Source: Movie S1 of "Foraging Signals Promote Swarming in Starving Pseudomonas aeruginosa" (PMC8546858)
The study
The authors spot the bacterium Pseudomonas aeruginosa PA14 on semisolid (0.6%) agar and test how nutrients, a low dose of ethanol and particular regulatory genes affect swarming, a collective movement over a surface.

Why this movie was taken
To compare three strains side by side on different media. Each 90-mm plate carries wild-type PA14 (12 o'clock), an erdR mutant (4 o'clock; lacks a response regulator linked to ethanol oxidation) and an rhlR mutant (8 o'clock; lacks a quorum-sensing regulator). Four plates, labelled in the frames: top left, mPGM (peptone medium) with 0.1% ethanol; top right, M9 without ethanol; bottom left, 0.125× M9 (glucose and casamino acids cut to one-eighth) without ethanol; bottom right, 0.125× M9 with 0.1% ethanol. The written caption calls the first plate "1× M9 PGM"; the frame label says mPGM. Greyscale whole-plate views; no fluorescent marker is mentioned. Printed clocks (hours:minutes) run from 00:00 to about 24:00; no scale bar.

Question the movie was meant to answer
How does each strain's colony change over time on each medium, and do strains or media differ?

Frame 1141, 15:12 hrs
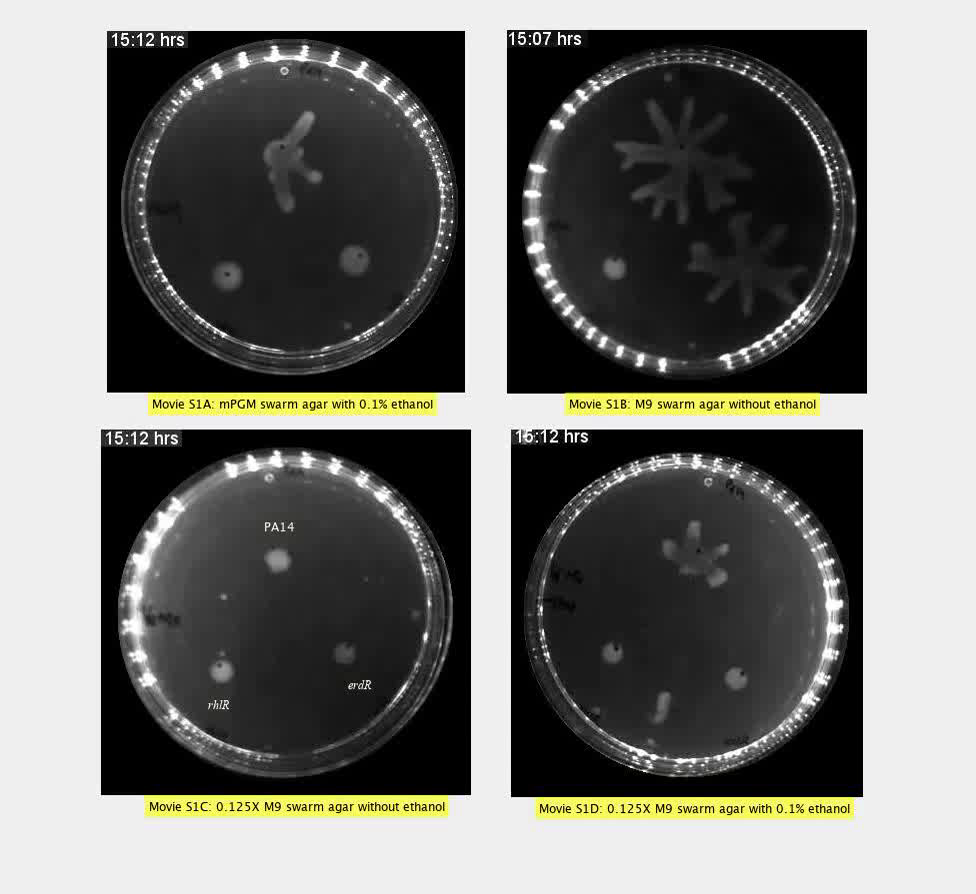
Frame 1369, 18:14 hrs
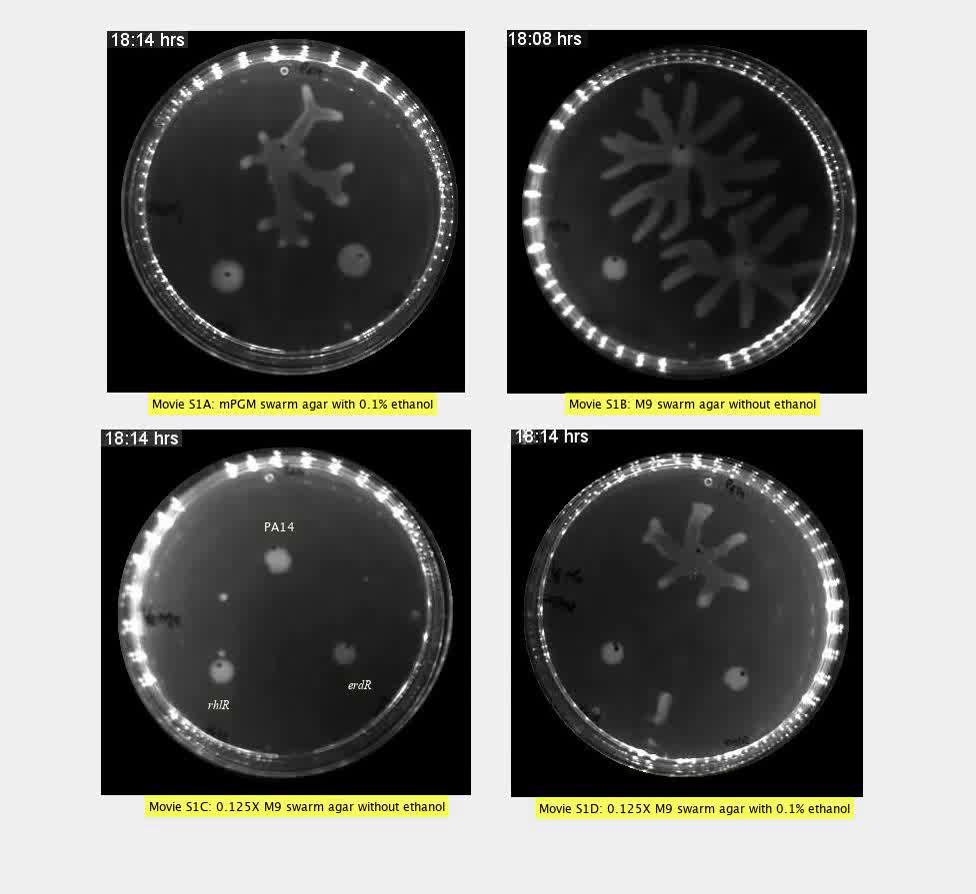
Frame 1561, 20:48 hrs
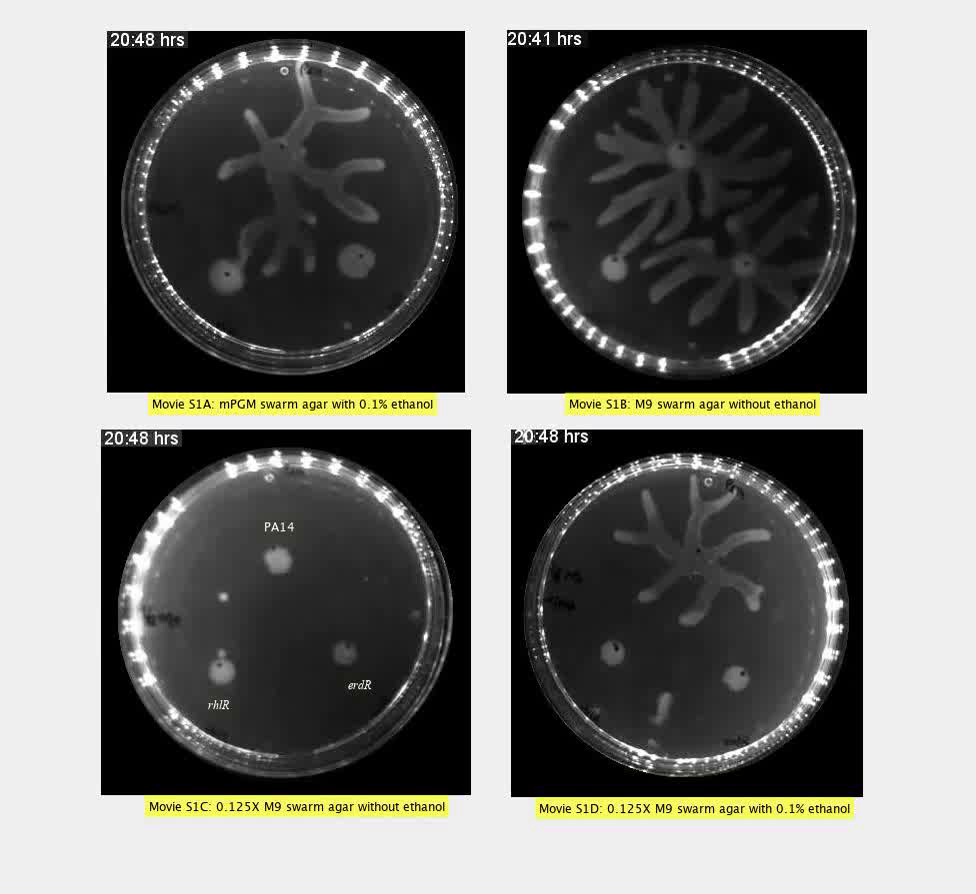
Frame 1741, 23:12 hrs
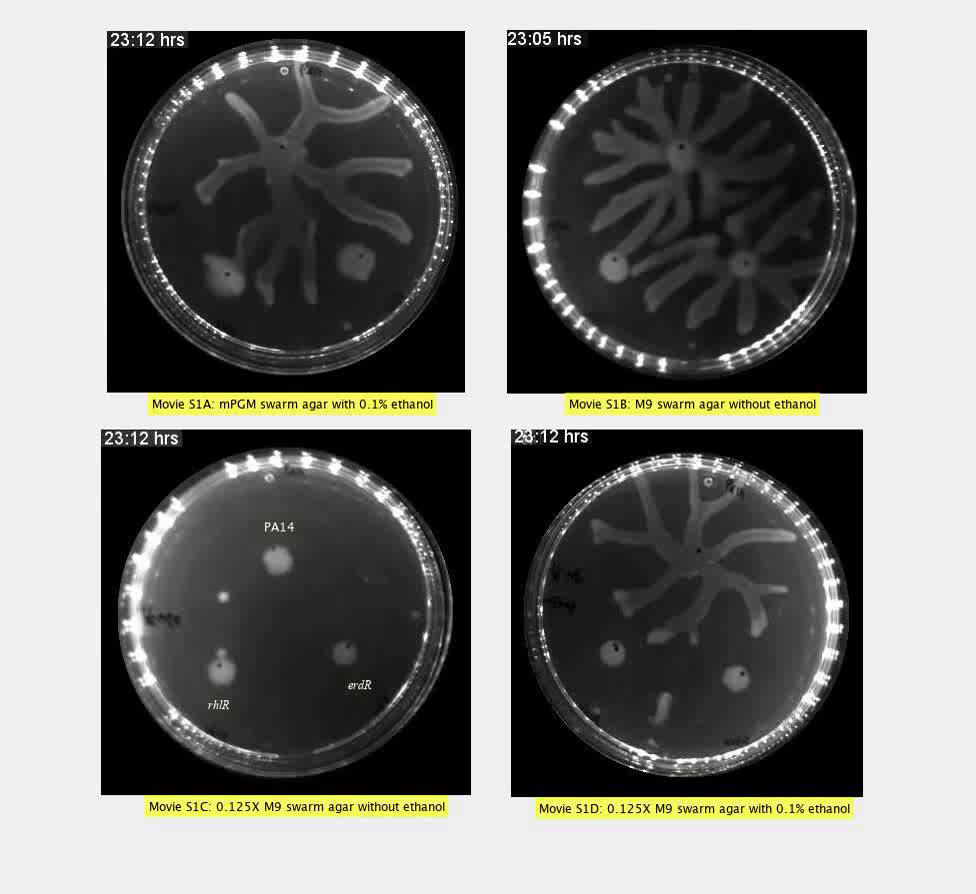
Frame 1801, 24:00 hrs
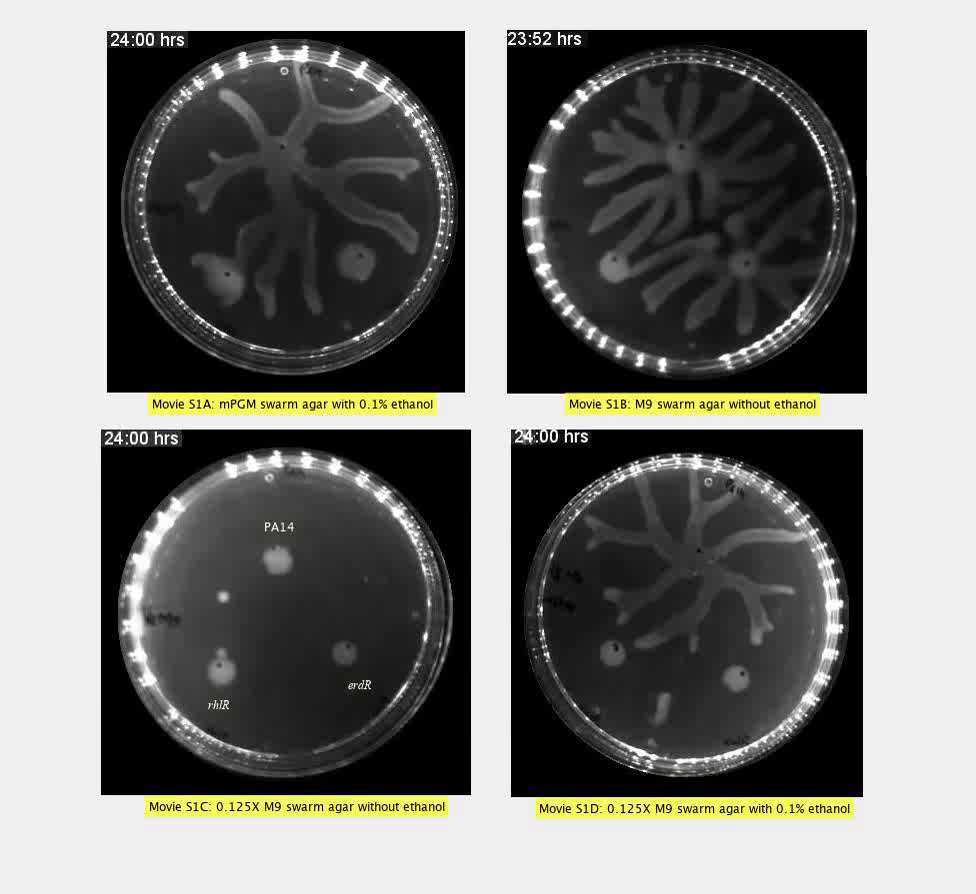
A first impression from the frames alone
Swarming colonies keep a gap from each other, while tips of both reach the non-swarming rhlR colony. Seen: facing wild-type and erdR tips stop a few millimetres apart by about 17:00 and remain mostly separate, yet a wild-type tip and later an erdR tip close onto rhlR. rhlR also consumes food, so local depletion explains this difference poorly. Known: tendril avoidance is thought to involve surfactant. Inference: repulsion may need surfactant, or an advancing wet film, from both sides. The encounters are few, and food or crowding could still contribute.

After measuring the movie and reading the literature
Swarms avoid each other, not a surfactant-poor mutant
On one plate, branches of two spreading bacterial colonies stopped about 1.5 to 3 mm short of each other, while a branch from each ran up against a third colony that cannot switch on surfactant production, as published work on surfactant-lacking mutants would predict.

What could not be tested comes first: surfactant is invisible here, no tendril reached an rhlA colony, and no surfactant-producing non-motile strain was used. The gap and contacts are seen; the cause is inferred.

Bacterial swarms send out branches that usually do not fuse. The question was whether, on the full M9 plate, wild-type and erdR branches avoid one another yet both touch the non-swarming rhlR colony, and whether repulsion needs surfactant from both sides.

The pattern is real, on one plate. The smallest wild-type-erdR distance fell from 21.5 mm at 10.6 h to 1.6 mm at 17.0 h and closed no further. It is 1.6-3 mm across usable thresholds; the loosest threshold joins everything late, but dark dips remain at 3 of 3 raw profiles, one weak. The wild-type tip reached rhlR at about 20-21 h. The erdR tip came within one pixel at 23.3 h, with a shallow dip left, so that contact is marginal.

The stop is not only plate ageing. Between 18.8 and 20.7 h four tracked facing tips moved 0.04, 0.00, 0.14 and 0.20 mm/h; nine free tips moved 0.42-1.52. All slowed later. The tips heading for rhlR were not clearly faster than free ones, apart from one erdR tip. Gaps between branches of the wild-type colony itself are at least as wide.

Wild type contacts rhlR on 2 of 3 plates where it swarms; plate D shows no contact with either mutant by 24 h. The non-swarming erdR colony stays untouched on plate A (5.4 mm) and on four still plates of Fig. S3. I first misread S3B as contact; zooming shows a gap. So the idea that both films must be advancing is not supported. Movie S2 has single colonies and cannot test any of this.

Surfactant-dependent repulsion fits best: the paper's rhlA reporter is off in rhlR and present, though lower, in erdR. Against certainty stand three contacts, the many targets of rhlR, and uncontrolled food and crowding.

The passages I read in the source do not discuss how colonies meet. The principle is published: wild-type satellites repel a PA14 swarm through rhamnolipids, rhlAB satellites do not, and branches enter them; a review says branches repel neighbours. rhlR behaving likewise is the expected outcome, so interest is low. What is left is a modest lead: a non-swarming colony with some rhl activity may be enough to keep branches away.

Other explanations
1. Food depletion or crowding between two large swarms, about 15% as main cause. For: facing tips lie between two consumers; all tips slow late. Against: WT reaches the bright, dense rhlR colony on 2 of 3 plates, and small non-swarming erdR is not reached on 5 of 5 plates. Not excluded.

2. Geometry/chance, about 10%. For: few tips, one plate per condition; on plate A tendrils near erdR run past it; on plate D no contact with either mutant by 24 h. Against: rhlR contact on two plates.

3. Quinolone signals (PQS/HHQ) as cause or contributor. PQS alone repels swarms. Not separable here.

4. Attraction to rhlR, below 10%. WT approach is only slightly above the fastest free tips (2.57 vs 2.21, then 1.53 vs 1.52); erdR is faster once (2.26), n=1.

5. Imaging artefact, below 5% for the gap: raw dips persist, though very thin growth would be missed.

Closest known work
Nearest opened: PMC10540625 (2023, read in passages). WT PA14 in the centre with satellites: PA14 satellites repel through rhamnolipids, rhlAB satellites do not; WT surfactant merges with rhlAB colonies, then tendrils enter. Same contrast, better controls. Left over here: rhlR in place of rhlAB, and a non-swarming erdR colony that is not touched.

PMC10540860 (review, passages): tendrils repel neighbouring tendrils; rhamnolipid, HAA and PQS models.

PMC10327653 (passages): surfactant layer and tendril front advance together; tendrils avoid others through surfactant sensing.

PMC6832071 (Bru 2019) and PMC1251603 (from memory, Caiazza 2005): tried, not in the open collection.

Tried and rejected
All tips simply stop together: rejected, facing tips stop earlier. Attraction to rhlR by speed: not convincing. Strain-specific avoidance: no, sibling gaps are as wide. Threshold dependence: gap varies by about 1 mm, loosest threshold joins everything, strict ones fragment. Advancing film needed from both sides: counted against, 5 of 5 non-swarming erdR uncontacted. My first reading of S3B as contact: withdrawn after zoom. Plate A rhlR grows from 80 to 130 mm2 after contact; rescue and WT invasion cannot be told apart without a marker.

